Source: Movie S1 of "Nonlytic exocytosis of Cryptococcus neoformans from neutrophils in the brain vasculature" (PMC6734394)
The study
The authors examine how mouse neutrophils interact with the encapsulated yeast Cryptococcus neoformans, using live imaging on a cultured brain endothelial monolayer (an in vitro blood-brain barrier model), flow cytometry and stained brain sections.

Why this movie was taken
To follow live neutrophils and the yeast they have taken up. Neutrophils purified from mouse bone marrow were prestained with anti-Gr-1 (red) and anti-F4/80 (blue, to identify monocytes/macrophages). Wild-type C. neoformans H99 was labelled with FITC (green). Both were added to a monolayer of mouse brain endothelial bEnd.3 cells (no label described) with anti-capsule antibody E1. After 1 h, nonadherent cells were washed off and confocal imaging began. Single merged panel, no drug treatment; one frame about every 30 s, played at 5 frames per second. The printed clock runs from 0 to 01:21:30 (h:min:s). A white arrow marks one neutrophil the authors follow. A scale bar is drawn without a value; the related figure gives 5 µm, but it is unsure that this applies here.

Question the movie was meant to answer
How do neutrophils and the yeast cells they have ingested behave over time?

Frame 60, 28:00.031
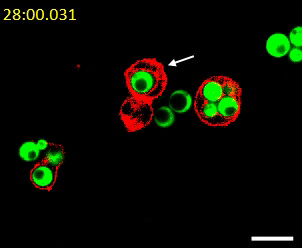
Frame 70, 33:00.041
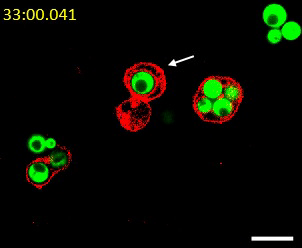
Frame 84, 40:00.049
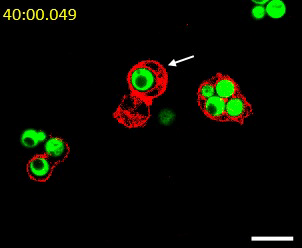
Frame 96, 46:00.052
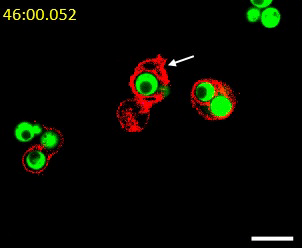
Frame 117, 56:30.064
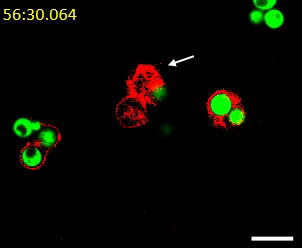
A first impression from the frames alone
Both yeasts leave almost together by the same side, suggesting a shared or fused compartment. Seen: a small FITC profile reaches the margin at 45:30-46:00. The large yeast then appears outside on that same flank, with a fainter yeast farther out along the line at 48:00. Before this (36:00-43:30) the large yeast sat nearer the opposite edge, so it did not simply exit where it was closest to the surface. Inference: the smaller yeast may have opened a route that the larger followed, or their phagosomes had merged. The identities of the two profiles are not certain.

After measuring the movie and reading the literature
Two swallowed yeasts leave by one side
In the one release event filmed, an immune cell pushes out a small and then a large yeast from the same side within about a minute; whether the two shared one compartment inside the cell cannot be decided from this movie.

What cannot be settled comes first. To say that two yeasts shared a compartment needs a phagosome membrane marker in 3D. This movie has one optical plane and a surface stain, and it contains one release event. My substitute tests do not decide.

The observation itself is confirmed, 1 of 1 event. The arrowed mouse neutrophil holds a small and a large Cryptococcus yeast. The small one reaches the right margin at frames 93-96 and is out of plane at 97; the large one is outside at 98. Frame 99, which the first reader was not shown, has both outside and in focus, the outer one matching the ingested small yeast in size. The large yeast had been lying left of the mid-line and left by the right flank.

Some measurements favour one compartment. The pair leaves along its own axis, keeps about 20-21 px spacing in the four measurable frames outside, and the Gr-1 ring around the large yeast is open toward the small one at frames 1, 5 and 65 and thin toward the exit at 97. Others do not. Pairs in the neighbouring neutrophil and in a free yeast clump have the same spacing (20.2 px). Red signal between touching yeasts is equally low in all three groups once optical overlap is high. The ring is not open at frames 86 and 93, and most of it is still there at 97. A thin membrane between two phagosomes could be hidden.

I put one shared phagosome, present from the start, at about 45%; a second abutting phagosome following through or beside the first opening at 33%; late fusion at 12%; coincidence or mistaken identity at 10%. Contact half an hour later, which I first counted as support, is withdrawn: the small yeast is lost after frame 102 and free yeasts were near.

The paper already presents the event. Fig. 1a marks both yeasts in these frames, and the text says the small yeast left first and the large one within 1 min; the legend writes of 'the phagosome'. It does not discuss compartment or exit side. Fig. 4b shows fixed tissue with 1 of 2 yeasts apparently out, so joint exit is not the rule. Concomitant extrusion of all yeasts is known in human monocytes (PMC2670303), and phagosome fusion in macrophage-like cells (PMC2535564). What is left as new is small: the exit side and geometry of one event.

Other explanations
(a) Two abutting separate phagosomes, the second released through or beside the first opening (the first reader's 'opened route'): about 33%. For: small leaves first; a thin membrane could be hidden; ring closed at 93 and largely present at 97. Against: exit along the pair axis, spacing kept for about 2 min outside. (b) Separate phagosomes that fused shortly before release: about 12%. For: ring closed at 86-93, more open at 95. Against: ring open at frames 1, 5, 65; changes of focal plane explain the difference equally well. (c) Independent releases that coincide: about 6%. Against: about 5% of yeast-laden neutrophils release at all. (d) Far profile is a different free yeast, or a focus shift: about 4%. Against: frame 99 size and brightness. Stuck yeasts (antibody E1/capsule) or mother-daughter attachment would be a cause of (best) or of joint exit in general; a free three-yeast clump shows that stuck yeasts occur in the dish, but attachment of this pair is untested.

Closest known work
Nearest: PMC6734394 (opened), which already reports this event, its order, timing and identities; left over are the exit-side and geometry measurements and the undecided compartment question. PMC2670303 (opened, passages): human monocytes release single yeasts or all 'concomitantly'; same outcome, other phagocyte. PMC2535564 (opened, passages): Cryptococcus phagosomes fuse into a single giant one in macrophage-like cells; fusion shown there, not in neutrophils. PMC1988836 (opened, passages): spacious phagosomes with several yeasts and complete extrusion in macrophages. PMC2920849 (opened, passages): phagosome-plasma membrane fusion at expulsion in macrophages. PMC10019626, PMC5900056, PMC7692806 (opened, passages): dendritic cells, Dictyostelium, review; none settles compartment sharing in neutrophils in the passages read.

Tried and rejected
Constant spacing as proof of one parcel: rejected, control pairs have the same spacing (20.2 px). Septum test: pooled medians look favourable (arrowed 33, right neutrophil 68, clump 25) but the difference disappears at high overlap. Ring test: open at frames 1, 5, 65, not open at 86 and 93. Co-rotation with the large yeast's vacuole: both clockwise but by unequal amounts (about 100 against 60 deg), so no rigid bond shown. Following the small yeast to the end stack: lost after frame 102; a faint spot about 19-21 px from the large yeast at 126-132 may be it or the free yeast's bud. So my earlier statement that the pair still touched half an hour later is withdrawn. Automatic small-yeast positions with low peak sit at the annulus edge (about 13 px) and were discarded; the search ring also limits distances to about 13-26 px. Large-yeast tracking was lost at 7-22; blobs of a check used. Duplicates/splices: none.

